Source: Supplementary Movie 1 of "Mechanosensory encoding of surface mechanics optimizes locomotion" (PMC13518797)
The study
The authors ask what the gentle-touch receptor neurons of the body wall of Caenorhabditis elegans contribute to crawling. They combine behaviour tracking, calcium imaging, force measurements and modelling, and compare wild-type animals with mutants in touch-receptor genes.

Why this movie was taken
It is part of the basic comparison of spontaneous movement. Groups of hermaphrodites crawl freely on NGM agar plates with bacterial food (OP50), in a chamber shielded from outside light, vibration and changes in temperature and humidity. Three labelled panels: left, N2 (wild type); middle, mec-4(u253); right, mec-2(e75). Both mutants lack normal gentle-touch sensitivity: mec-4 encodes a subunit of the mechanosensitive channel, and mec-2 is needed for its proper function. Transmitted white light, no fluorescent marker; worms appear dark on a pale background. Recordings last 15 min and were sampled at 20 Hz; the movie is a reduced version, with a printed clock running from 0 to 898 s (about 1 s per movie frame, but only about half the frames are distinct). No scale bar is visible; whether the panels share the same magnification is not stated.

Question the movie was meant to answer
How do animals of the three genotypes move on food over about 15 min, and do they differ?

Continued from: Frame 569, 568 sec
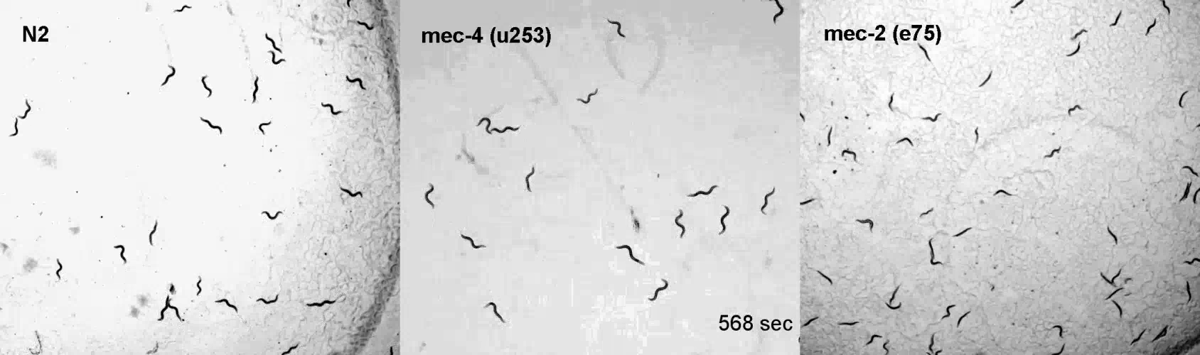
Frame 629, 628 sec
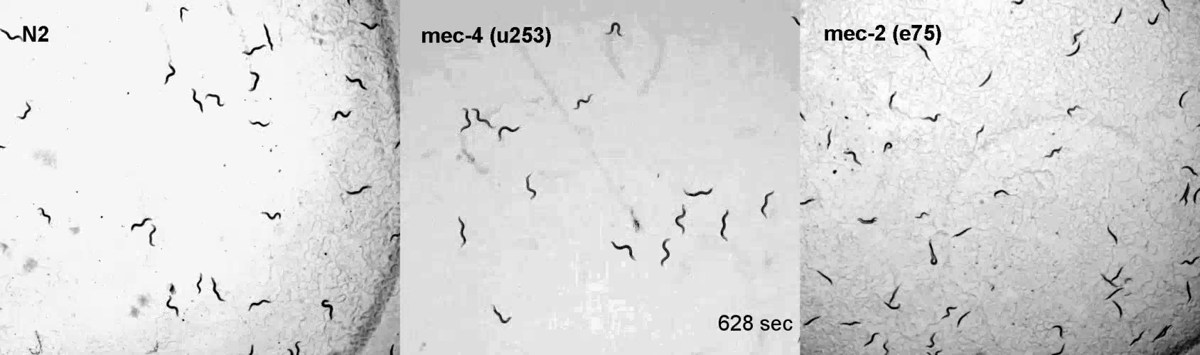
Crawling toward a neighbour and settling beside it occurs with and without normal MEC-4, so these close groupings look like chance encounters among dwellers rather than something gentle-touch sensing produces or prevents. In N2, one worm slowly reaches another by about 608 s and stays close; a second pair also draws together. The upper pair tangles by 578 s, with one worm looped, then lies side by side and pulls apart to almost end to end by 628 s. In contrast, one lower N2 worm leaves its group and crawls out of view, while another, near the food edge, loops at 618 s without visible contact and is opening at 628 s.

In mec-4, one worm travels about two and a half body lengths, reaching a touching pair at about 608 to 618 s. The pair has parted slightly by 628 s. Contact may have contributed through other mechanosensors, but spontaneous rebending fits too.

A mec-2 worm curls one end by 618 s and another is hooked at 628 s, yet no sustained run appears and most stay put.

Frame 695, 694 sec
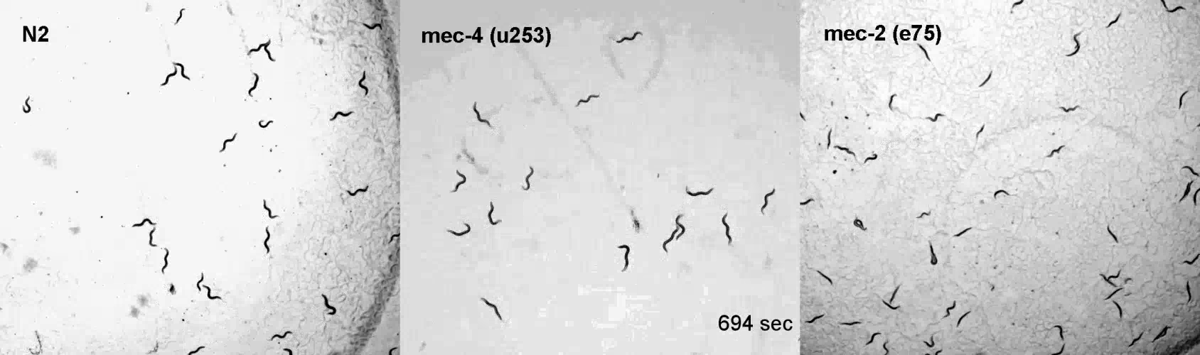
Departure after contact is clearest here in N2, but a mec-4 cluster disperses over the same interval, so separating does not require normal MEC-4. Near the N2 food edge, a newcomer meets a stationary worm by about 646 to 650 s and overlaps it at 660 s. By 664 s the two have parted: one crawls about two and a half body lengths to a dweller, which barely shifts, while the other leaves the opposite way. Touch-evoked escape fits, though I cannot tell which animal left which way, and the newcomer may simply have passed through. Higher up, another N2 worm loops at 640 s, opens by 650 s, approaches a dweller and crawls off.

In mec-4, one of the three grouped worms loops at 640 s and leaves on a new course. A second travels two to three body lengths and the third stays, suggesting that each switches state independently. Elsewhere, two mec-4 neighbours come to overlap.

In mec-2, the two worms in long contact twist round each other near 664 s and close into a ring by 672 s, held to 694 s without travelling. Another mec-2 worm curls repeatedly and creeps about a body length toward a neighbour. Most others remain still, again suggesting rare run initiation rather than lost bending.

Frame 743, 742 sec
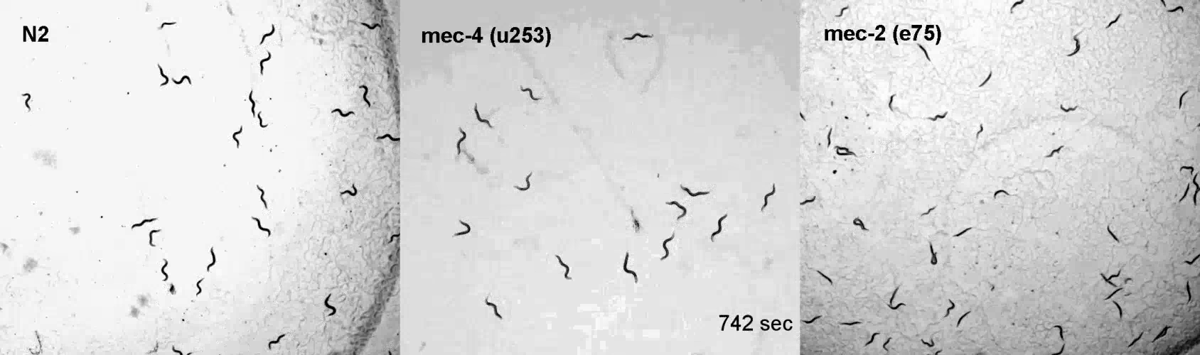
Sustained forward drive without normal MEC-4 is clear here. One mec-4 worm opens its bend by 702 s and crawls steadily away on regular waves, about two and a half body lengths by 742 s, with no visible contact at the start. A second covers about two body lengths, and a third bends deeply, then moves off on a new axis. Internal motor circuits and proprioception could sustain such runs, while nearby dwellers barely shift.

Parting and regrouping also recur. The overlapping mec-4 pair slides into a nearly end-to-end row by 702 s and separates by 742 s. In N2, the lower pair bends side by side at 710 to 718 s, then parts, while the upper pair separates by 710 s but is close again by 726 s. An N2 loop in the upper group, closed at 718 s, opens by 726 s.

MEC-2 is not needed for brisk crawling either: one mec-2 worm enters the field by 718 s and crosses its corner, about three body lengths in 18 s, before it leaves. Another mec-2 worm joins its neighbour by about 706 s, and the two stay together, tangled into a ring-like shape by 742 s. Most others stay put.

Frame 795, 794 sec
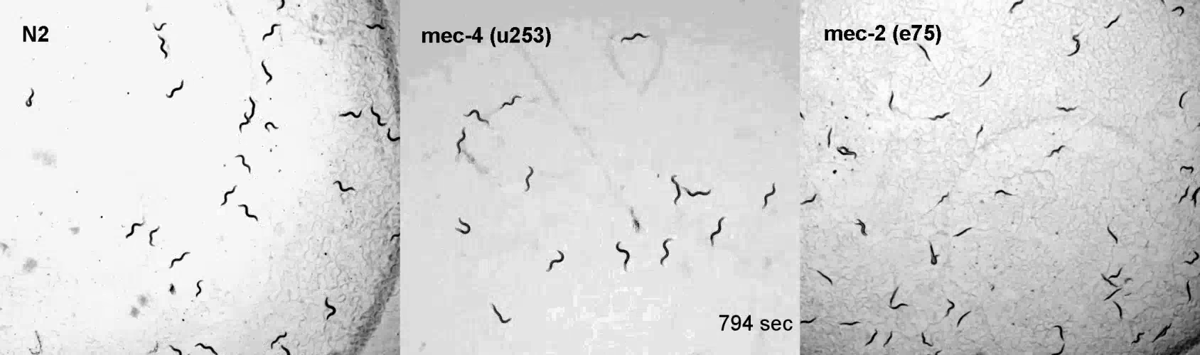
Repeated approach, withdrawal and return is the pattern in N2 here, as expected if forward crawling, backing and turning keep alternating during dwelling. One N2 worm reaches a stationary neighbour's end by 769 s, draws off about half a body length by 786 s, then overlaps it again at 794 s. Touch-evoked reversal could explain the retreat, but its return shows no lasting avoidance. Below, a worm crawls upward about two body lengths and comes close beside another, which keeps its place.

The upper N2 pair separates more fully: one worm loops at 760 s, reopens on a new axis by 769 s and moves off, while its partner crawls up to a third worm. An isolated N2 worm rebends repeatedly without any neighbour, so contact is not needed for deep bends.

In mec-4, one worm straightens from its hook and ends up touching its neighbour, while another advances about half a body length; no long run appears. The coil formed by two mec-2 worms is still closed at 768 s and opens by about 778 s without either leaving. The ring-like pair also stays together, and most others stay put.

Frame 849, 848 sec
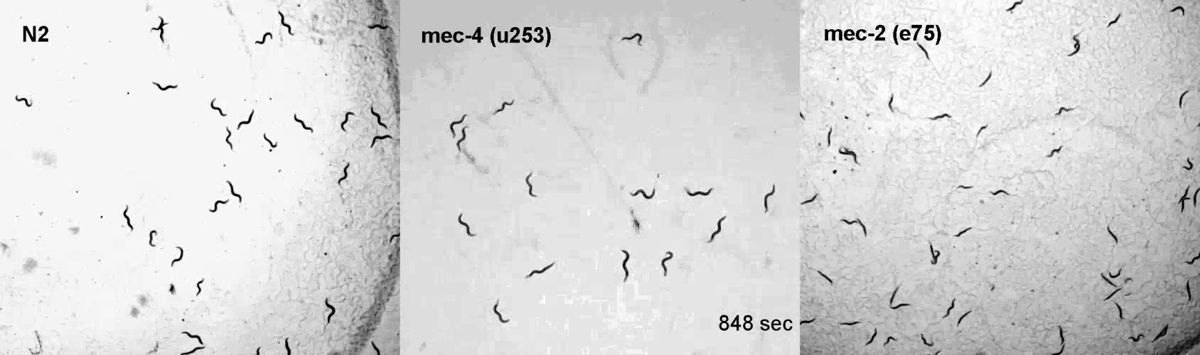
Two contacts, one in N2 and one in mec-4, end in much the same way, which suggests that a worm can delay leaving a neighbour until its own turn-and-travel circuits switch, with or without normal MEC-4. The overlapping N2 pair shifts into an end-to-end V by 812 s and parts by 830 s: one worm moves off about a body length while the other stays. In mec-4, one partner bends tightly from 804 to 820 s, opens by 830 s and draws away about a body length, again leaving its companion behind. Such long contact argues against immediate touch-evoked escape in N2.

Another N2 worm hooks at 820 s, loops at 830 s and opens by 840 s, then moves off with no visible neighbour, fitting a spontaneous omega turn. A second runs about two to three body lengths. A lower N2 pair crosses at 830 s, then remains close.

In mec-2, the two worms in long contact bend together, and one stretches out by about 848 s while still touching the other. The ring-like tangle loosens from about 832 s. A small mec-2 worm creeps about a body length with no neighbour touching it. Most mec-2 animals still hold position.

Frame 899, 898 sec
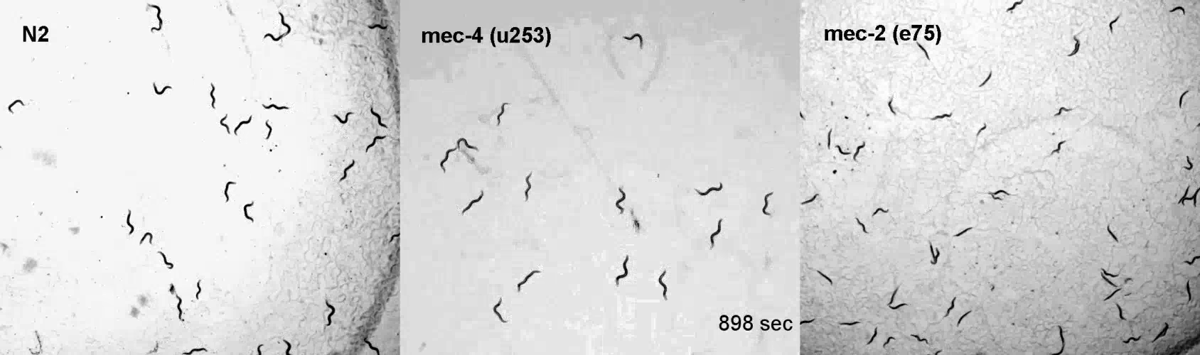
Turning and short-range travel continue in all three genotypes to the end, so neither programme strictly needs normal MEC-4 or MEC-2. In N2, the close central pair draws apart by 872 s; one partner folds into a U at 880 s, then reopens farther away. Contact may have contributed, but two other N2 worms loop and open with no visible neighbour touching them. Another N2 worm meets its companion at 856 and 872 s, withdrawing each time, while the companion barely shifts. Touch-evoked reversal or ordinary alternation fits.

One mec-4 worm loops at 864 s and moves off on a new axis, and a crossed mec-4 pair disentangles by 890 s.

In mec-2, the pair in long contact parts by about 866 s and one worm crawls off about one and a half body lengths. The ring-like tangle opens but its members still touch. A small creeping worm reaches a dweller by about 874 s and overlaps it. Most others hold place. Across 15 minutes, mec-2 shows by far the least travel, probably through rarer run initiation, but crowding, age and food could contribute. Scaled to body length, mec-4 displacements are close to those of N2: in about 9% and 11% of one-minute windows, respectively, a worm moves more than a body length, against about 1% in mec-2. Turn frequency was not counted.

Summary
Crawling in these worms arises from alternating dorsal and ventral muscle contractions whose bends push against the agar. Touch receptor neurons can bias forward and backward command circuits, and may also sense the worm's own bending. All three genotypes show undulation, deep bends and runs, so none of these strictly needs normal MEC-4 or MEC-2. N2 worms mix dwelling, runs of about one to four body lengths and repeated turns. mec-4 worms do much the same (for example, a run of about two and a half body lengths ending near 742 s). Most mec-2 worms stay in place throughout. The exceptions are a worm that crawls in from about 48 s and joins another near 110 s, the joined pair crawling as one (208–232 and 310–326 s), a partner that leaves at 376 s, a worm crossing a field corner (718–736 s) and a small slow creeper. Most striking mec-2 coils involve two worms in contact. Deep bends often open without travel, suggesting that turning and forward drive are separately gated. Contact has no fixed outcome in N2 or either mutant.

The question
The movie answers partly. In one-minute windows, worms move more than a body length in about 11% of cases in N2, 9% in mec-4 and 1% in mec-2; median displacements are 0.23, 0.18 and 0.04 body lengths. Of worms followed for over 400 s, 41 of 48 mec-2 tracks stay within about one body length, against 2 of 22 in N2 and 3 of 17 in mec-4. So mec-2 clearly travels least, while mec-4 is close to N2. Overlaps and field edges break tracks, so these are approximate. The mec-2 difference probably reflects rarer run initiation, since individuals can propel themselves briskly. The movie cannot establish reversal rate or turn frequency, and it does not show that loss of touch sensing is the cause: each genotype is one group, and crowding, food, age or magnification may differ.

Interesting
1. mec-4 and mec-2 worms both lack normal gentle touch, yet only the mec-2 group is still. MEC-2 also acts in smell, and in other work mec-2 mutants left the starting point of a chemotaxis assay (PMC10035767), which argues against a general motor defect. Altered food sensing, background, age or crowding could explain the dwelling. I am confident of the stillness, unsure of the cause. Test age-matched worms on matched lawns, with touch-neuron-specific MEC-2 rescue, a second allele and a mec-4;mec-2 double mutant.

2. One mec-2 worm seems to cling to one partner from about 110 to 376 s, run with it, then stay coiled on another until about 866 s. This resembles male mating, in which the male presses and curls his tail around a mate (PMC2715377); hermaphrodites speed up when males touch them (PMC12843523). The plates were meant to hold hermaphrodites, and tails cannot be resolved, so confidence is low to moderate. Image the tail, and exclude contact bouts when scoring spontaneous runs.

3. One N2 worm holds a closed loop from about 272 to 336 s, far longer than the roughly 10 s of a touch-evoked escape with its omega turn (PMC3614513). Arousal may gate bend release, or the companion it touches may hold it. I am fairly sure of the duration. Image turn-circuit neurons and muscle calcium.

4. N2 dwellers often ignore passing or touching neighbours (72–86, 500 s). Slow contact may be too weak, or dwelling may reduce responsiveness. Confidence is moderate. Apply calibrated touches to dwelling and roaming worms while imaging touch neuron calcium.

